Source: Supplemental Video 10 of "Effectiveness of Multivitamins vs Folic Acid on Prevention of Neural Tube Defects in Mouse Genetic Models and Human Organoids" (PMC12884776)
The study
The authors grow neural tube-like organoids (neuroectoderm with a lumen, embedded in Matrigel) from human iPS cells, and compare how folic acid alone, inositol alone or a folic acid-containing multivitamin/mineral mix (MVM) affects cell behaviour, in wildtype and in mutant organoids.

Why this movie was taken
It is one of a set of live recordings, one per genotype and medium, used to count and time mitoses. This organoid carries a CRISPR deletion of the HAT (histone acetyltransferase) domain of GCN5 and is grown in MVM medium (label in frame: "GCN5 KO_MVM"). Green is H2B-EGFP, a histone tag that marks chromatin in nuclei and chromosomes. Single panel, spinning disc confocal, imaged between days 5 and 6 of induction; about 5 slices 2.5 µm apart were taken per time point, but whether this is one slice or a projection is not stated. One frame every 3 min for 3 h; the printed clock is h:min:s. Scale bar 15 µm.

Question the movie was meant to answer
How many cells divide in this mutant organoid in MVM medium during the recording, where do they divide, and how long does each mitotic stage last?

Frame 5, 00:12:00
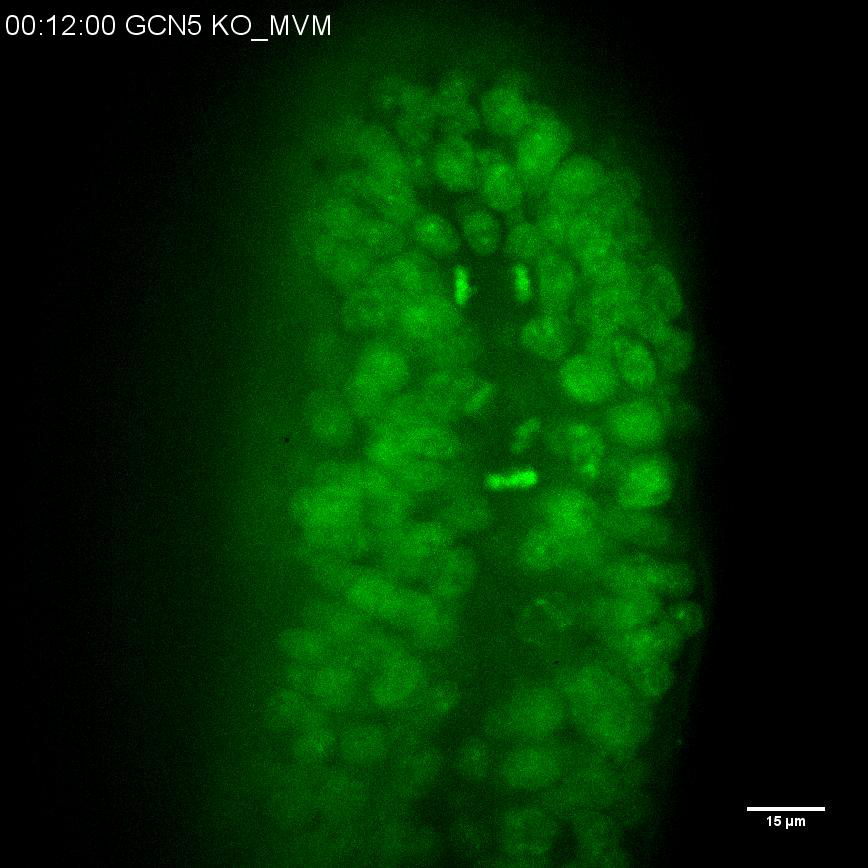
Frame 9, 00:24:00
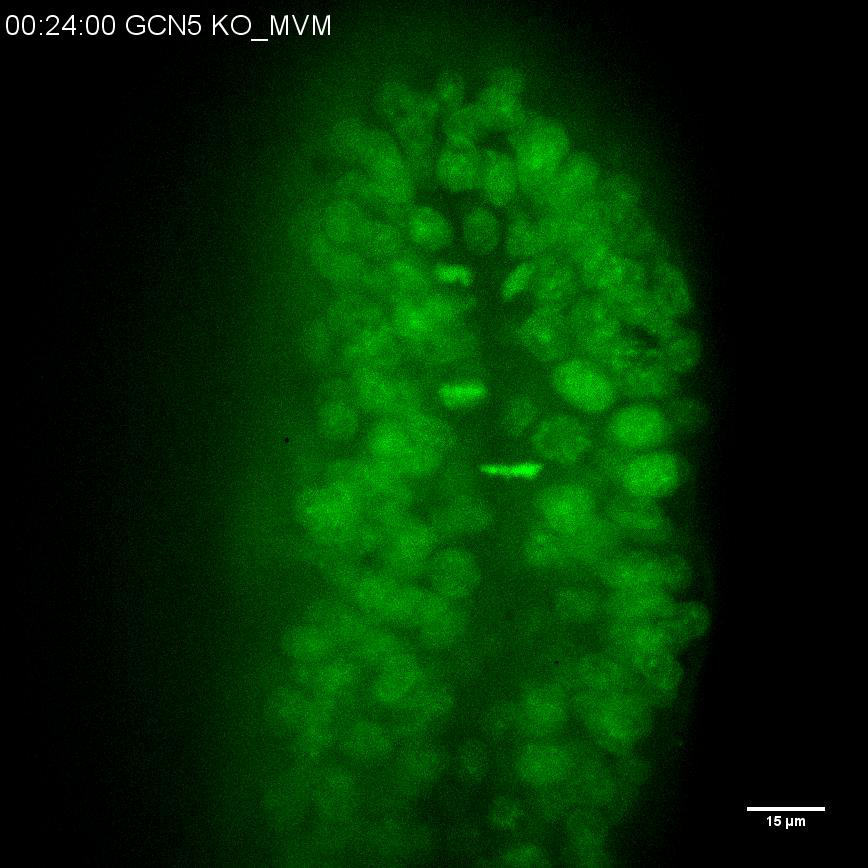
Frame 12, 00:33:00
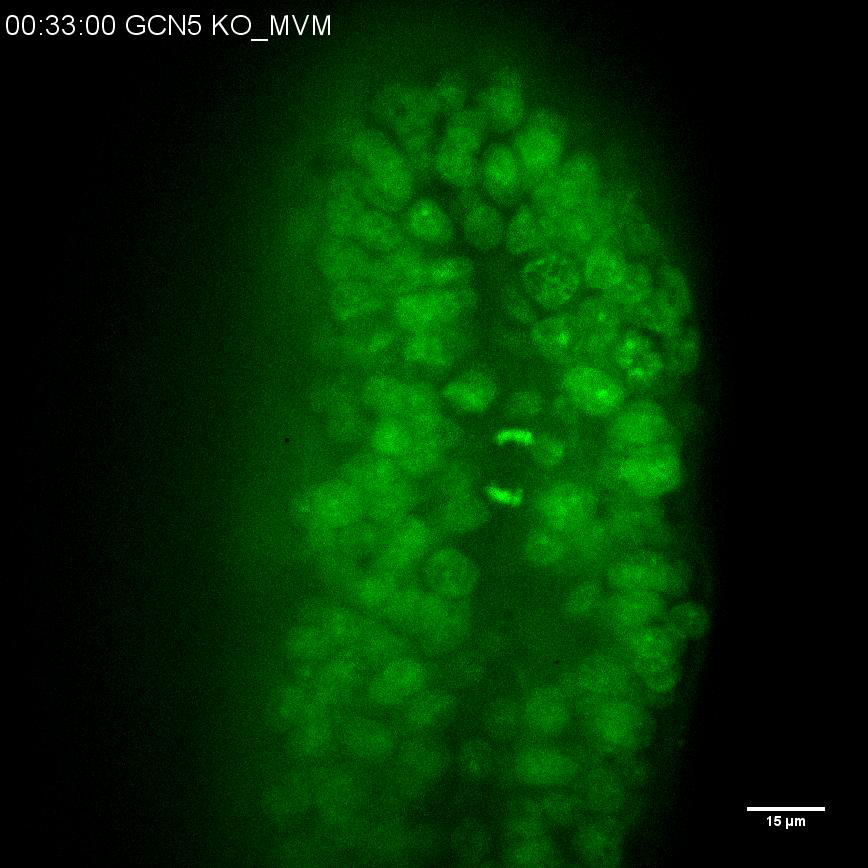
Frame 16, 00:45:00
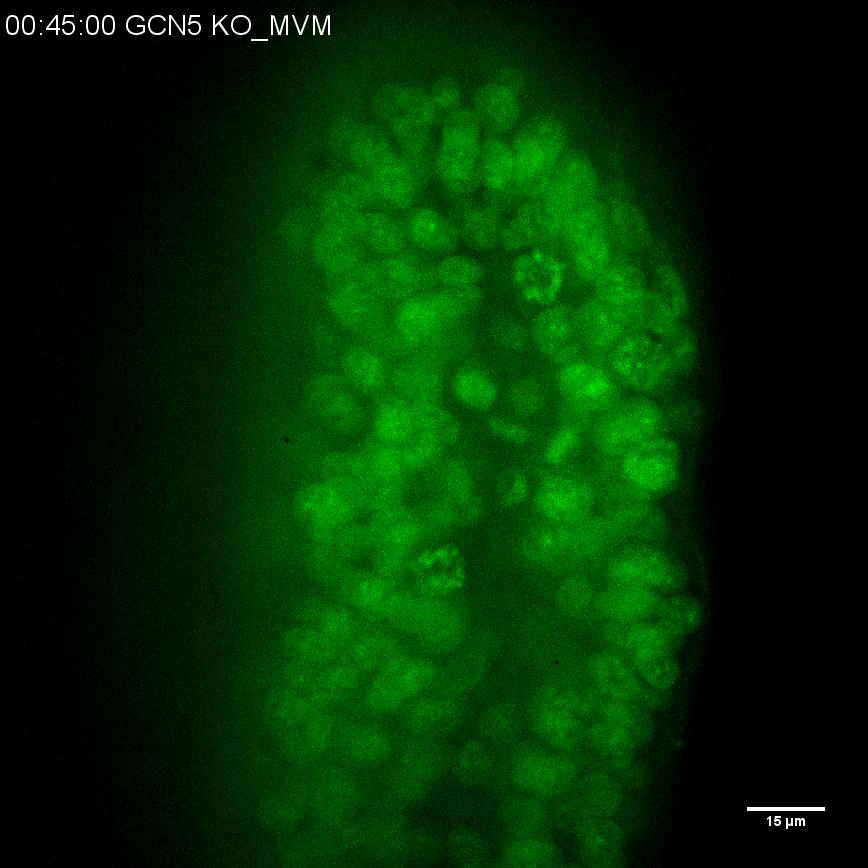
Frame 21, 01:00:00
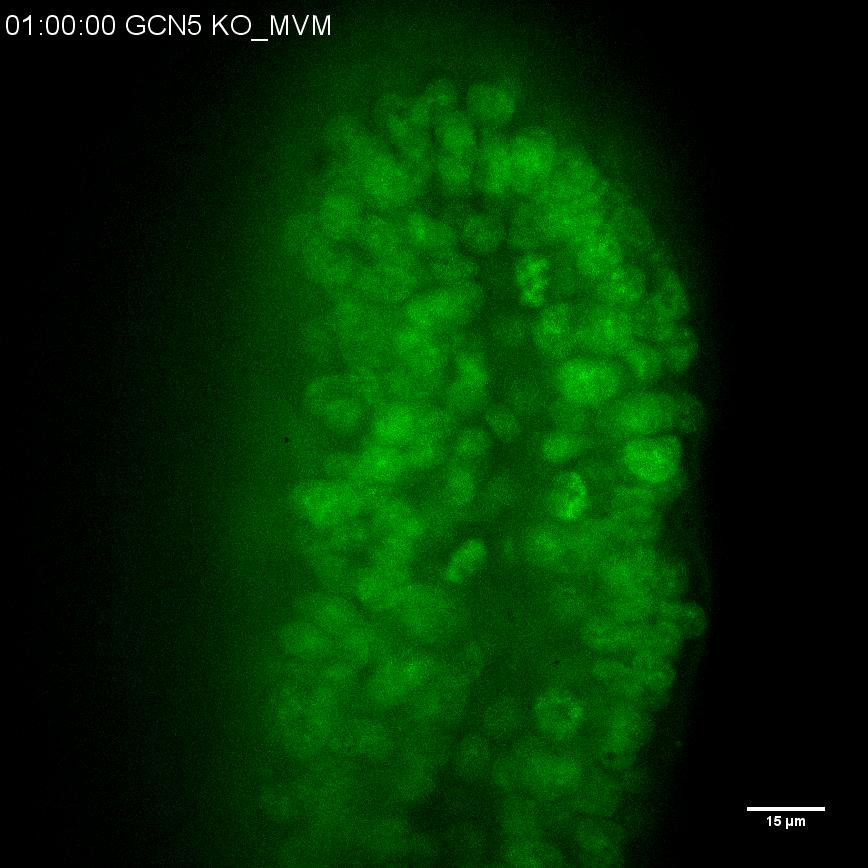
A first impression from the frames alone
Several divisions near the tip place their sisters on opposite flanks of the lumen strip. Seen: the first division (9-24 min) sends one chromatin set to each flank. The late division (splitting 168-171 min) leaves one set along each edge of the V-shaped strip by 174 min. The division at 66-78 min also separates mainly across the strip. Known: in the zebrafish neural rod, midline-crossing divisions deposit daughters on both sides while the lumen forms. Inference: the closed tip may use similar cross-midline divisions to supply both walls or extend the lumen. The simpler alternative is ordinary planar division in cells lining the curved end, or an apical floor just out of plane. The notes read these divisions one by one as planar and did not consider this pattern.

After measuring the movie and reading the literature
Tip divisions across a narrow lumen look ordinary
Near the closed end of one neural tube-like organoid, two of five tracked divisions left sisters on opposite sides of the dark central strip, which ordinary division around a curved end can explain, although no cell outlines were labelled to prove it.

The test that would settle this, apical and membrane labelling in full depth, cannot be run: the movie shows only chromatin in one panel. What follows separates what is seen from what is inferred.

Neural progenitors divide at the surface facing the lumen, and in a closed tube the walls meet in a curved end. The first reader saw divisions near that end put sisters on opposite sides of the dark strip, and suggested a link to the crossing divisions of the zebrafish neural rod.

Seen: two of five resolved tip divisions do this. A separates by 12.0 um at 85 degrees to the strip; J, dim and late, by 11.7 um at 61 degrees. The reader's third example, D, sends one set under the end cap, not to the left wall. Two further divisions were missed: H splits along the strip at 1 degree and both sisters go right; I splits across at 87 degrees but both stay left. Crosswise splitting itself is commoner, four of five at the tip against one of four in the shaft, but this is not significant (p = 0.21).

Inferred: A lies directly under the cap, where crosswise means parallel to the end wall, so it is an ordinary planar division there. Its sister distance is no longer than in along-axis divisions (12.5-12.9 um). The strip at that level measured about 8 um in three of four windows, but the sisters' own chromatin partly sets those edges. J speaks against a simple narrow-end account: the strip there is 13-19 um wide, so J may be oblique or belong to the floor or roof.

In the mutant grown in control medium, whose lumen is open and black, one tip cell also splits across by about 11 um and both sisters stay on the curved end wall, though direct contact between them is not shown. Of three divisions followed frame by frame in two other movies, none put sisters on opposite walls. That is a small sample.

The source paper measures cleavage angle and, in Fig 4e, outlines a tip lumen as a closed arch. The nearest paper opened describes zebrafish divisions that cross a solid rod before a lumen exists, with Pard3 at the cleavage plane; nothing here tests polarity.

Ordinary planar or oblique division at a curved end is the best explanation (about 75%); overlap in depth is next (15%); a zebrafish-like crossing is unlikely (4%). No general claim beyond this one organoid is made.

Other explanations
1. Overlap in depth (projection or grazing section) as the main cause: about 15%. For: dim round nuclei in the strip, J dim, projection not stated. Against: A is sharp throughout.
2. True midline-crossing, mirror-symmetric division: about 4%. For: appearance of A and J (2 of 5). Against: D, H, I (3 of 5) do not fit; authors draw a closed arch around the tip lumen; no polarity data. The actin-lined slit in Video 1 is a different organoid.
3. Other or undetermined: about 6%.
Separate question, tip bias: the tip/shaft difference may be chance (p = 0.21, 9 divisions). Oblique division with one sister pushed into the lumen is counted within the best explanation; it fits F and possibly J.

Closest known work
Nearest opened: PMC2791883 (opened by keyword). Zebrafish C-divisions are mediolateral and put one daughter on each side of a solid keel/rod, with Pard3 at the cleavage plane, before a lumen forms. Same: sisters on either side of a midline (2 of 5 here). Differs: a lumen is already present, no polarity marker, 3 of 5 do not fit; the review says the amniote neural plate inherits its polarity.
PMC3785970 (abstract only): epithelial spindles lie perpendicular to the apicobasal axis so daughters stay in the sheet; the ordinary rule used here.
PMC8959941 (abstract only): oriented division in 3D models.
PMC12390842 (opened by keyword): brain organoid lumen growth and fusion; retrieved passages do not treat sister placement.
Left as new: only a description of two crosswise placements at one organoid's tip.

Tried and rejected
Automatic anaphase-pair detector on five H2B movies: found A, B, D, E, H, K; missed F, I, J; gave false pairs, so only hand-checked divisions were counted. Strip width by threshold: unreliable at y=280 because the dividing cells' own chromatin sets the edges. Tip-versus-shaft Fisher test: not significant (p = 0.21). Drift, bleaching and repeated frames rejected as causes. Not counted: event C, the division in the right-hand tissue at frames 57-61 (no anaphase seen), and a faint lower one around frames 27-31.

